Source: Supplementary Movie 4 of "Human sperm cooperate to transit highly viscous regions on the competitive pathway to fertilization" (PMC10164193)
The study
The authors load raw human semen at the inlet of a microchannel filled with a more viscous medium (polyvinylpyrrolidone solution, 15 to 100 cP), imitating viscosity contrasts in the female reproductive tract, and film how sperm swim after crossing into it.

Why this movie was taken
It is one of several examples of sperm groups of different size and arrangement. The supplement lists it as a group of 7 sperm in 100 cP medium; the number of heads and tails is hard to confirm in the frames shown, so the count and viscosity rest on the file's numbering. The on-screen label "Sperm group" marks the group; other sperm are also in view. Single panel, grayscale transmitted light, no fluorescent marker. In the general assay, the setup is incubated at 37 °C for 20 min, then imaged with a 20× objective. Whether the semen was frozen donor or fresh patient material is not stated. No clock or scale bar is visible in the frames shown; frame interval and playback speed are not given.

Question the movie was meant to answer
How are the sperm in the labelled group arranged, and how do the group, its individual members and the nearby sperm move, if at all?

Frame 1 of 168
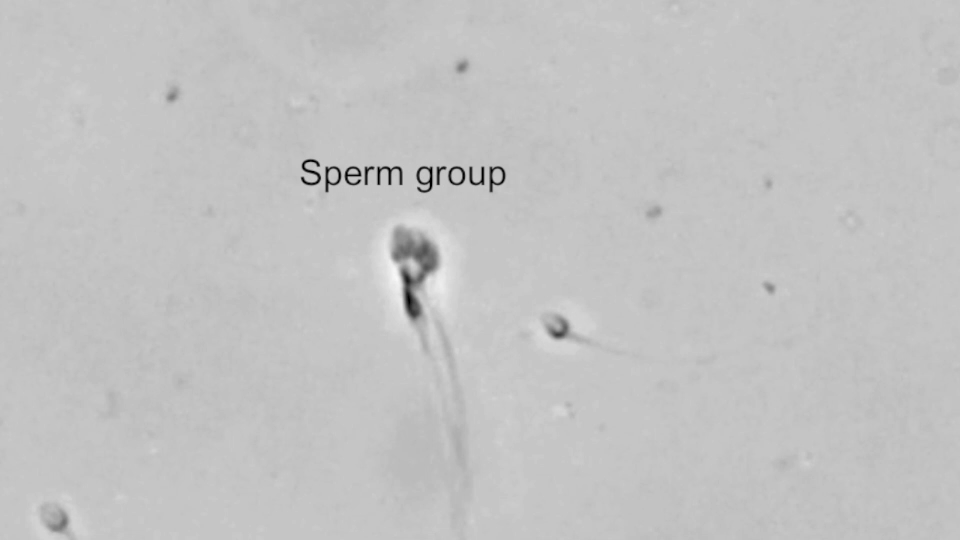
Human sperm have crossed from semen into a thicker polymer medium, where the labelled cells are held together at their heads. Each sperm has a flat, oval head carrying the condensed nucleus and acrosome, a mitochondria-wrapped midpiece, and a flagellum in which dynein motors slide microtubules, using ATP, to send bends toward the tip. At this scale viscous drag overwhelms inertia, so a cell advances only while its flagellum beats, and higher viscosity generally shortens and flattens that beat. The experiment asks whether grouped cells swim as a unit in such a medium and how they compare with single cells.

In this frame several heads pack side by side into a compact cap, with a dense, narrow body just behind, probably another head seen edge-on. The flagella all run back the same way and gather into at least two long strands, so the members are aligned, and their thrust, if they are beating, could add rather than cancel. I cannot confirm seven cells. A solitary sperm nearby points its head obliquely toward the group, its single tail trailing away, and another lies farther off. What binds the heads is not visible; adhesion, seminal material or the fluid's elasticity are all possible. One still frame cannot show who is motile.

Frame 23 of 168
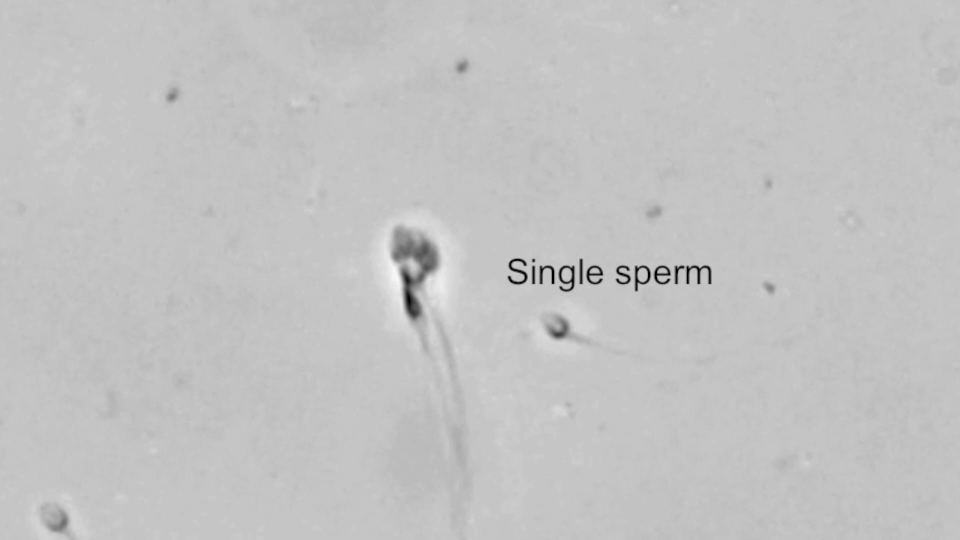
Neither the grouped sperm nor the single cell has changed: every head, and every visible stretch of flagellum, keeps its position and curvature. This should not be read as paralysis. Beating flagella would be expected to show different bends, and even immotile cells usually drift or jitter a little, so the exact match, with only the label changing, suggests the authors held one frame while annotating it. Motility therefore remains untested.

The label now picks out the solitary sperm beside the group as the "single sperm", making it the built-in comparison: one flagellum driving one head in the same fluid, against several aligned flagella behind a shared cap of heads. Its head points toward the group's flank, across the group's long axis, so if both swim head-first, their paths should differ in direction and could come close to each other.

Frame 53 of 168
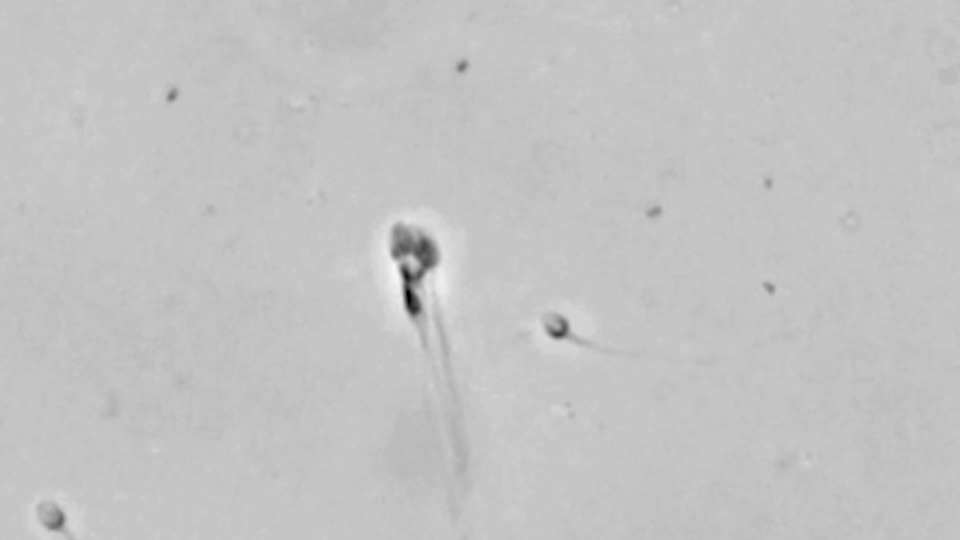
The grouped sperm are now beating and have begun to creep forward as one body, so their flagella are powered. After holding still for most of the interval, the cap of heads and the dense body behind it shift together, by a small fraction of a head length, in the direction the heads face. The flagellar strand that bowed outward now runs straighter behind the heads, as expected when dynein-driven bends travel along it. Nearby specks stay put, which argues against bulk flow carrying the cells. The heads keep their arrangement, so whatever binds them withstands this first pull; whether every member contributes thrust cannot be seen.

The single sperm's tail also changes curvature just behind its head, probably a beat, but its head has not clearly advanced. The more distant sperm edges forward head-first. This onset supports the earlier held-frame reading, but it is too brief to compare speeds.

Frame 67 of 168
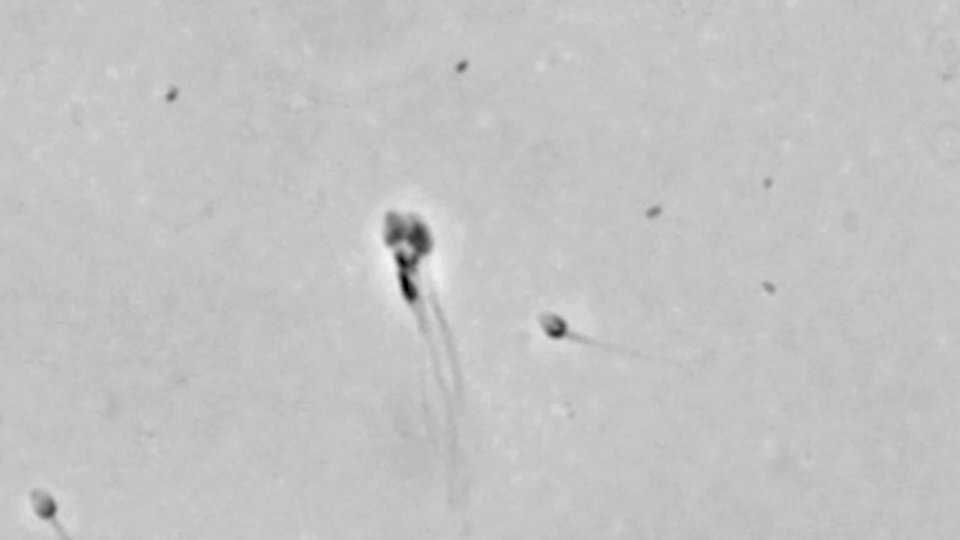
The grouped sperm keep swimming as one body: the cap of heads and the dense body behind it advance together by roughly half a head length, straight along the group's axis, while nearby specks stay put. The heads stay joined, though the notch between the front lobes is clearer, probably from slight rocking or rolling. Behind them the flagella change curvature and separate into more distinct strands, showing that they are not bent in perfect unison. Their beats are therefore probably only partly synchronised, but because they all point backward, their thrust can still add.

The single sperm is beating too: its tail goes from curved to straighter and its head changes aspect, probably tilting or rolling, yet it barely advances. Its weak progress may reflect a poor beat or contact with the channel surface. Being alone is not enough to explain it, since the distant sperm covers nearly the same distance as the group. Grouping gives no clear speed advantage so far.

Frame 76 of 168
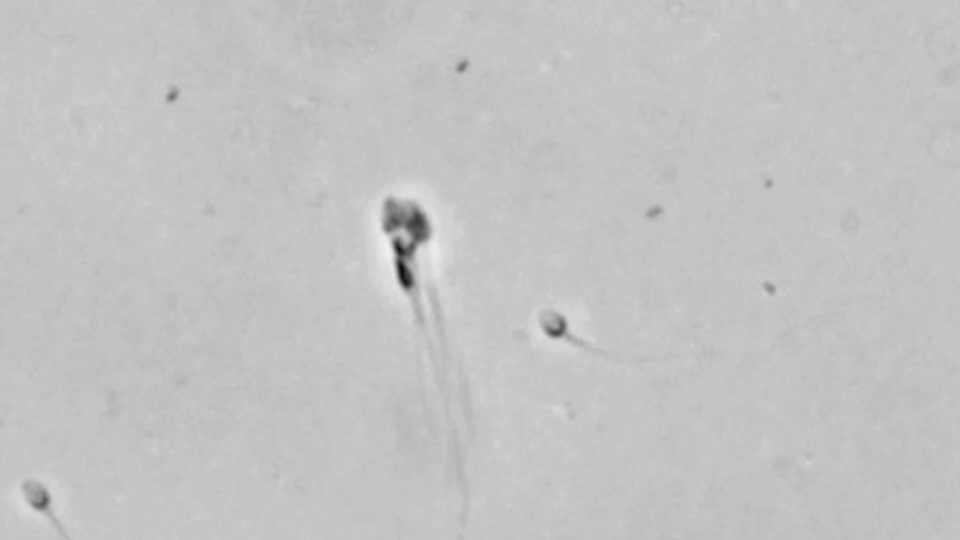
The grouped sperm are swimming steadily: the cap and the dense body behind it advance together by about two fifths of a head length, almost straight. The flagellum beside the cap does most of the visible bending, bowing and straightening, yet the cap hardly swings sideways. With several heads joined, extra drag and partly cancelling side forces probably steady it. The cap also keeps the same face and lobe pattern throughout, so slight rocking fits better than the full rolling I allowed for earlier.

The single sperm's flagellum goes from nearly straight to a long, smooth curve as a new bend forms near the head, but the cell stays almost in place: its head stops, and even slips back very slightly, while that bend forms. It had edged forward a little before, so this may be the recovery part of a weak beat as easily as a head lightly held by the surface. The distant sperm advances head-first by about four fifths of the group's distance, so grouping still shows cohesion and steadiness more clearly than extra speed.

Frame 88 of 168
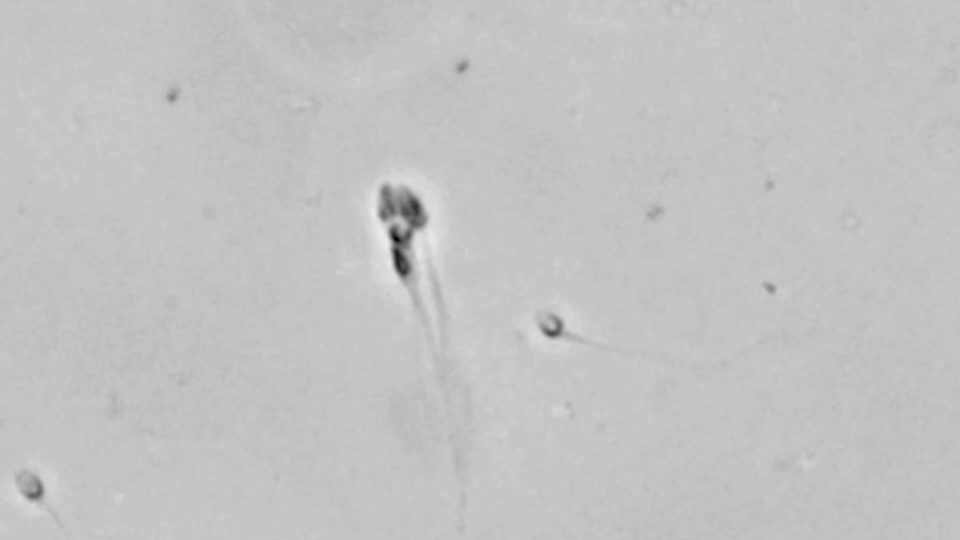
The grouped sperm keep swimming head-first as one unit, advancing by about two fifths of a head length while the cap and the dense body behind it stay aligned. Several elongated heads now stand out side by side in the cap, but nearby specks change sharpness too, so a focus shift probably explains this better than loosening. The flagella do not share the work equally to the eye: the one beside the cap bows outward, then swings in close to the strand from the trailing heads, while that strand hardly shifts relative to the heads. Their convergence is therefore mostly one flagellum's stroke, not two moving together. The quieter flagellum may be weakly active, passive, or beating toward and away from the viewer.

The single sperm shows a clearer beat: its tail straightens near the head while the bend appears farther toward the tip, as expected for a dynein-driven wave travelling outward. Its head creeps forward by about a tenth of a head length as that happens, so poor thrust or surface drag fits better than a fixed attachment. The distant sperm covers about four fifths of the group's distance, still too small a gap in one cell to show that grouping increases speed.

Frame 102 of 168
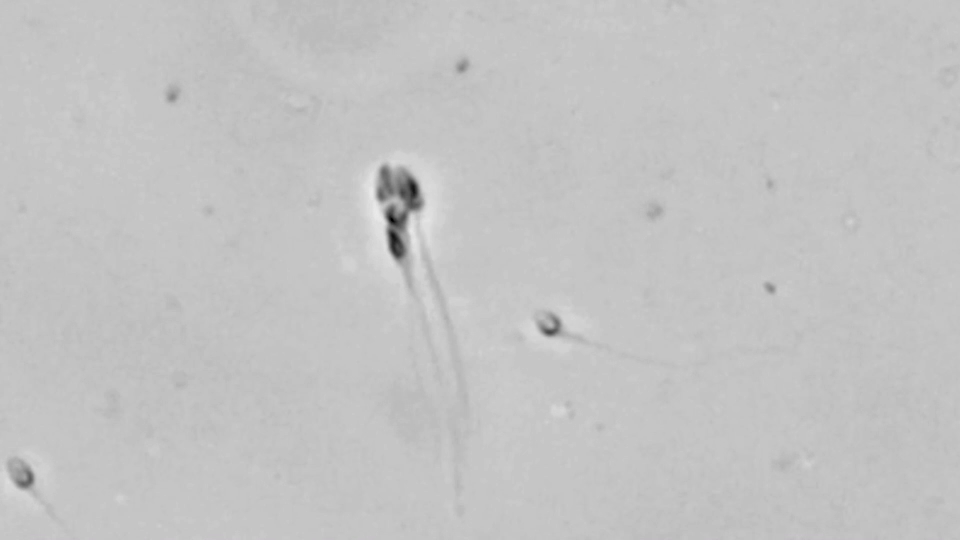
The grouped sperm keep driving forward as one unit, gaining a little over half a head length. The two main flagellar strands stay apart for much of their length. One emerges beside the cap and swings repeatedly from side to side, with swings that widen toward its tip; the other emerges from the dense body and stays nearly still relative to the heads. The cap's heads and the trailing members therefore probably feed different strands, and most of the beating that can be seen comes from the cap side. The forward drive looks even, but the flagellum beside the cap is caught only about three times per swing, too coarsely to tell whether the group surges with each stroke or is pushed smoothly.

The dense body I called one head now looks more like two units in tandem, suggesting a staggered group, though seven cells remain unconfirmed.

The single sperm's tail forms a bend near its head that then moves toward the tip, and its head creeps only a few hundredths of a head length, so beating still yields little progress. The distant sperm covers about four fifths of the group's distance, a modest difference that one cell cannot turn into a speed benefit.

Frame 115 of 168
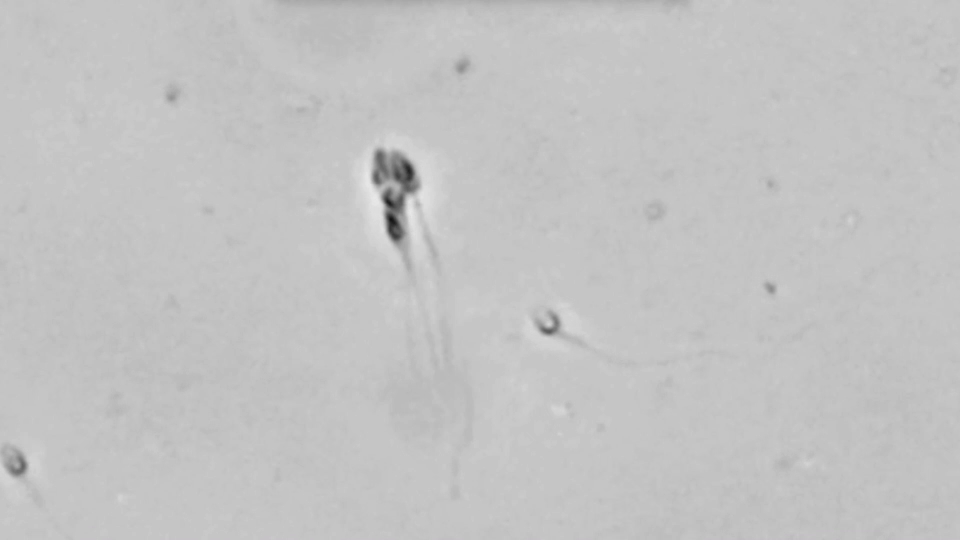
The grouped sperm keep swimming as one body, advancing about another half head length with the cap and trailing heads in fixed register. The flagellum beside the cap now shows a repeating beat: it bows outward, swings in close to the trailing strands, bows again, then swings in once more. The strands from the trailing heads shift only slightly meanwhile. Because the active flagellum keeps sweeping past them, that slight motion could be passive, carried by the fluid or by tiny rocking of the joined heads. The inward phase resolves at least three strands instead of the two main ones I described, so more than two flagella trail from the group, still short of confirming seven cells. The heads barely swing during these cycles, as expected of a large joined load in viscous fluid.

The single sperm's flagellum forms a sharper bend nearer its head, perhaps the start of a new wave, and the head gains only a few hundredths of a head length, with a small backward slip as that bend forms. A weak beat against drag explains this without attachment. The distant sperm advances about four fifths as far as the group, so any speed benefit remains small and uncertain.

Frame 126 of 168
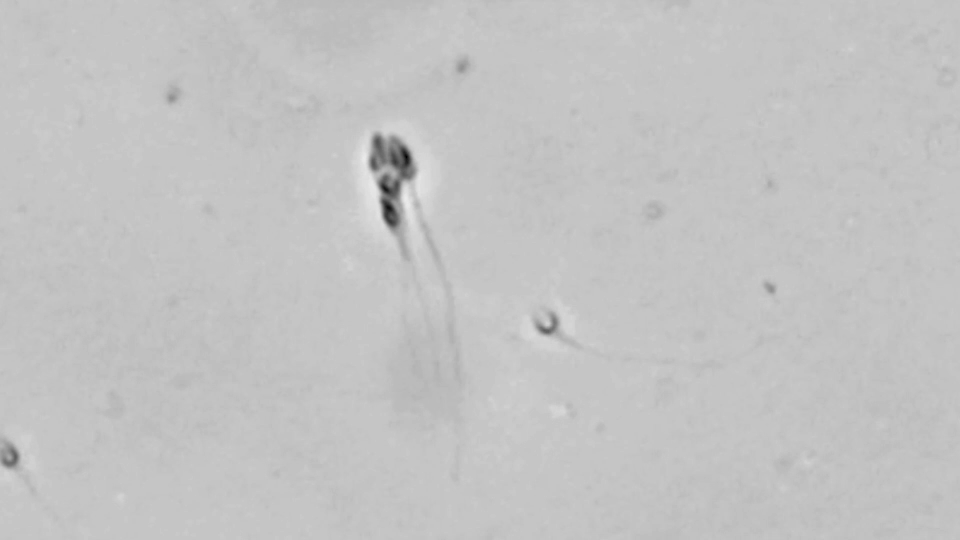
The grouped sperm advance a little under half a head length, and the flagellum beside the cap now shows more clearly how it pushes. It bows outward partway along, then straightens near the heads while its bend lies farther toward the tip, and then bows again. That sequence fits dynein-driven waves repeatedly leaving the head end, and its swing grows several-fold toward the tip, so this flagellum is probably beating actively rather than being swept along. The strands from the trailing heads lie well apart from it and flex much less, so they give little sign of beats of their own in the plane of view. The cap and tandem heads stay in fixed register.

The single sperm's tail also straightens and then curves again, but more slowly, completing roughly one beat in the time the group's flagellum takes for two. Its head gains a few hundredths of a head length and then slips back slightly. Lack of beating is therefore not what slows it; a slow, ineffective stroke or surface drag is more likely.

The distant sperm covers roughly three quarters of the group's distance as the front of its head begins to pass out of view. The group keeps a modest lead over this one cell, which had about kept pace when swimming began.

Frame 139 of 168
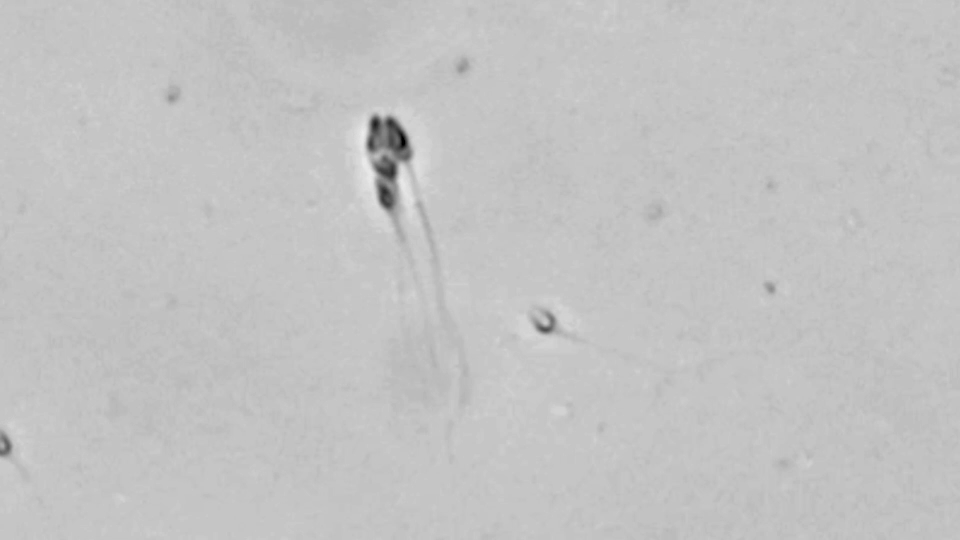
The grouped sperm keep swimming head-first, gaining a little over half a head length while the cap and tandem heads hold their arrangement, so the joint between cells continues to withstand repeated thrust. The group is now moving roughly a fifth faster than over its first stretch of swimming, between frames 53 and 88, whereas the distant sperm's pace has hardly changed. The cause is not visible; a small change in depth or tilt could alter drag. The flagellum beside the cap straightens, bows outward, then straightens near the heads while its bend lies farther toward the tip, adding further cycles to the active beat inferred before. The trailing strands stay almost where they were relative to the heads, so the varying gap between them comes mainly from the one active flagellum.

The single sperm's tail also flattens, curves and straightens again. Its head first hangs back, then creeps forward about a tenth of a head length, in the direction it faces. This stop-and-creep follows its own beat, which favours weak thrust or surface drag over firm attachment.

The distant sperm covers about three quarters of the group's distance, a repeatable but modest lead for the group over one cell, now partly out of view.

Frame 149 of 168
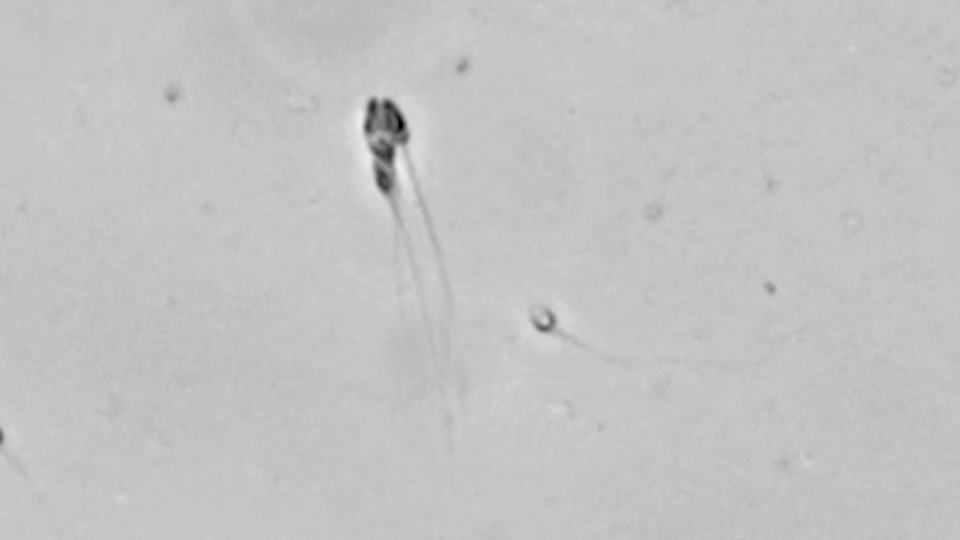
The grouped sperm advance a little over half a head length over this slightly shorter interval while the cap and tandem heads stay locked together, so they keep at least the faster pace they had reached. The flagellum beside the cap bows, draws straighter, bows again, and ends straight near the heads with its bend farther toward the tip, so dynein-driven waves are still being renewed. A fainter third flagellum lies on the far side of the trailing heads' main strand. Both of these stay nearly still relative to the heads. Flagella therefore trail on both flanks, but visible beating comes from one, so the nearly straight path is better explained by the large joined load, or by beating out of the plane of view, than by thrust seen to balance from two sides.

The single sperm's tail carries one bend away toward the tip and forms a new one nearer the head. The head pauses, slips back slightly and resumes, for a net gain of only a few hundredths of a head length. That fits the stop-and-creep of a weak beat and needs no attachment.

The distant sperm still appears to cover about three quarters of the group's distance, but its head is now mostly out of view, making that comparison weak.

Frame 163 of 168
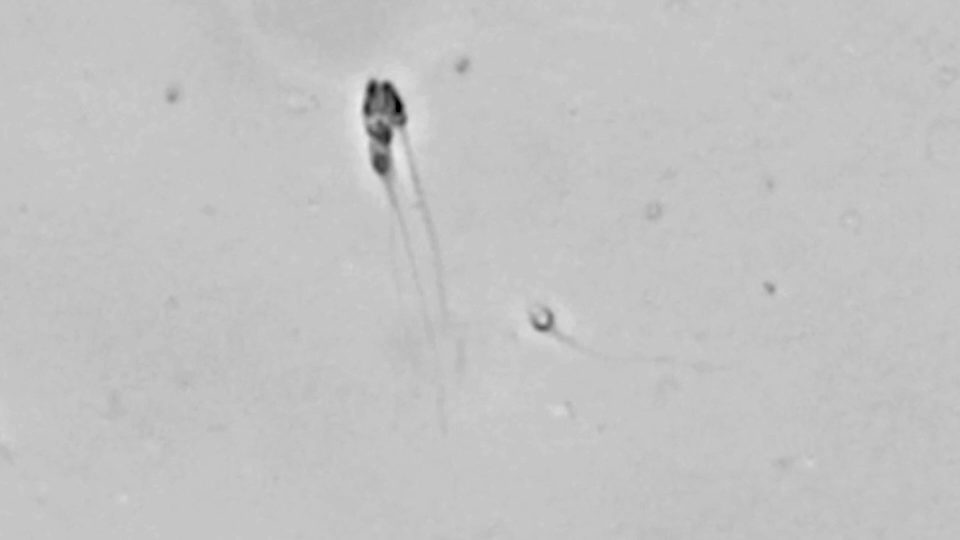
The grouped sperm are still driving forward as one unit, gaining about half a head length while the cap and tandem heads stay locked. The flagellum beside the cap straightens, bows outward, then draws straighter near the heads with its bend farther toward the tip, so dynein is still renewing the wave. Its brief apparent break looks like a compression remnant, not a severed tail. The main strand from the trailing heads moves little by comparison. Any share it has in the rhythm is slight, about a quarter of its neighbour's swing or less, and could be passive.

The single sperm's tail fades beyond its first stretch, then reappears as a shallow curve, probably because it beats partly out of focus. Its head creeps on by about a twentieth of a head length, then pauses as a new bend forms near the head, so slow and ineffective thrust remains the better explanation.

The distant sperm leaves view, ending the only comparison with a freely advancing single cell. The movie therefore supports cohesive, steady group swimming with a modest lead over that one cell, too little to establish a general speed advantage.

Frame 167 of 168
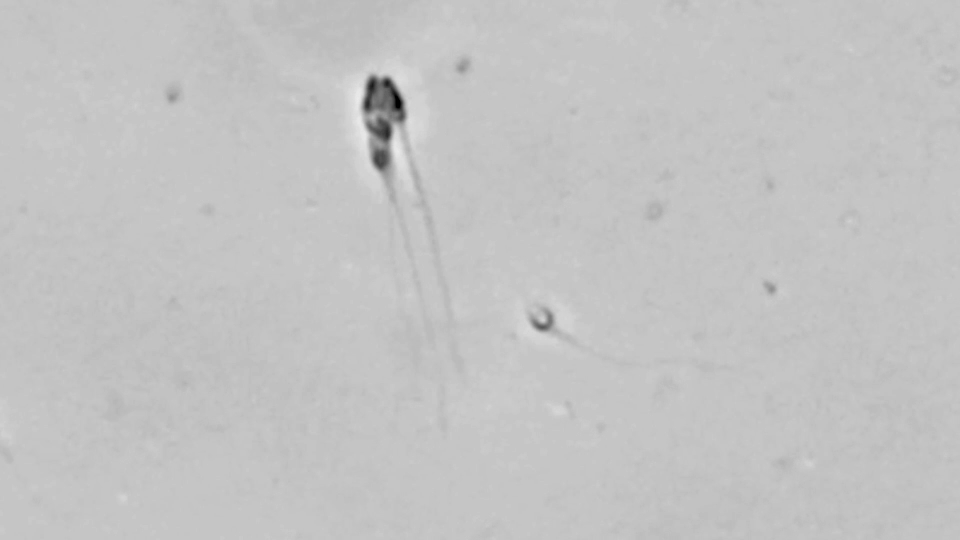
The grouped sperm make one last small advance, about a tenth of a head length along their axis, with the cap and tandem heads still locked together. The flagellum beside the cap changes shape in the same step: its far part, which turned inward before, now runs straighter and slightly outward, as expected if a bend has moved on toward the tip. It can be followed continuously past the earlier apparent break, supporting an intact tail. The faint third flagellum can also be traced farther back, nearly parallel to the main trailing strand.

All cells change together in one jump and then match exactly, so repeated images probably explain the stillness, not stalled motors.

The single sperm's tail curves slightly more while its head barely shifts. The group thus ends as a cohesive, propelled unit, with its seven-cell count and binding mechanism unresolved.

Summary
Several human sperm swim as one body, joined at their heads and driven by at least one clearly beating flagellum. In an active tail, dynein sends bends toward the tip; because viscous drag dominates, progress requires continual beating. The first frames are a held image; swimming begins at frame 53. By frame 167 the group has advanced head-first about four and a half to five head lengths along a nearly straight path, past specks that stay in place, with cap and tandem heads in fixed order. Its pace rises by roughly a fifth between frames 53–88 and 126–165.

The flagellum beside the cap swings widely, more so toward its tip, about once every eight frames. The trailing heads' strands move about a quarter as much or less. The labelled single sperm beats about half as fast, with each bend travelling from head to tip in about 18 frames. Its head creeps, pauses and slightly slips back in the same rhythm, gaining about half a head length in all, which favours weak thrust or surface drag over firm attachment. The distant sperm keeps pace at first, covers about four fifths of the group's distance between frames 67 and 139, then leaves view.

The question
The movie answers this partly. The arrangement is clear in outline: heads packed side by side in front, at least two staggered behind, and at least three flagella all trailing backward (frames 115, 149, 167). Seven members cannot be confirmed. Frames 53 to 167 clearly show cohesive, forward swimming. Individual contributions are unequal to the eye: the flagellum beside the cap probably beats actively, while the others could be passive, weak, or beating out of the plane of view. The group outpaces both other sperm, the single one about ninefold and the distant one by about a quarter, but two cells, one barely progressing, cannot establish a speed benefit. With no clock or scale, absolute speeds remain unknown, and repeated images leave only about three views per cycle of the group's fastest flagellum, so even its apparent rate is provisional.

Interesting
First, the tandem heads sit behind the cap rather than beside it. Trailing cells may push on those ahead, or may simply have stuck there. The stagger is fairly certain, its function a guess. Fluid elasticity alone is an unlikely glue: in bull sperm it produced clusters whose members came and went unattached, and a polyvinylpyrrolidone solution behaved as non-elastic and left most cells swimming singly [PMC5466690]. Higher magnification with nuclear and flagellar labels would count cells; antibody tests, gentle enzymes and washing out seminal plasma could probe the bond.

Second, one flagellum does most of the visible beating. The trailing strand shares its rhythm only faintly, as passive sweeping, slight rocking of the joined heads or weak coupling would all produce. Conjoined heads in small groups of sperm have been linked to synchronised flagella and faster swimming [PMC9535079], but strong synchrony is not seen here. High-speed tracing of each tail, at several viscosities and with one flagellum stopped by laser, would separate these.

Third, the group speeds up while the distant sperm hardly does, so a change in playback does not explain it. The cap's widest part narrows by only about a twentieth and its front by about a tenth, while specks lose sharpness, so a shift in focus or a slight tilt is more likely than tighter packing. Whether a change in depth or tilt eased the drag is a guess. Three-dimensional imaging of swimming groups would decide.

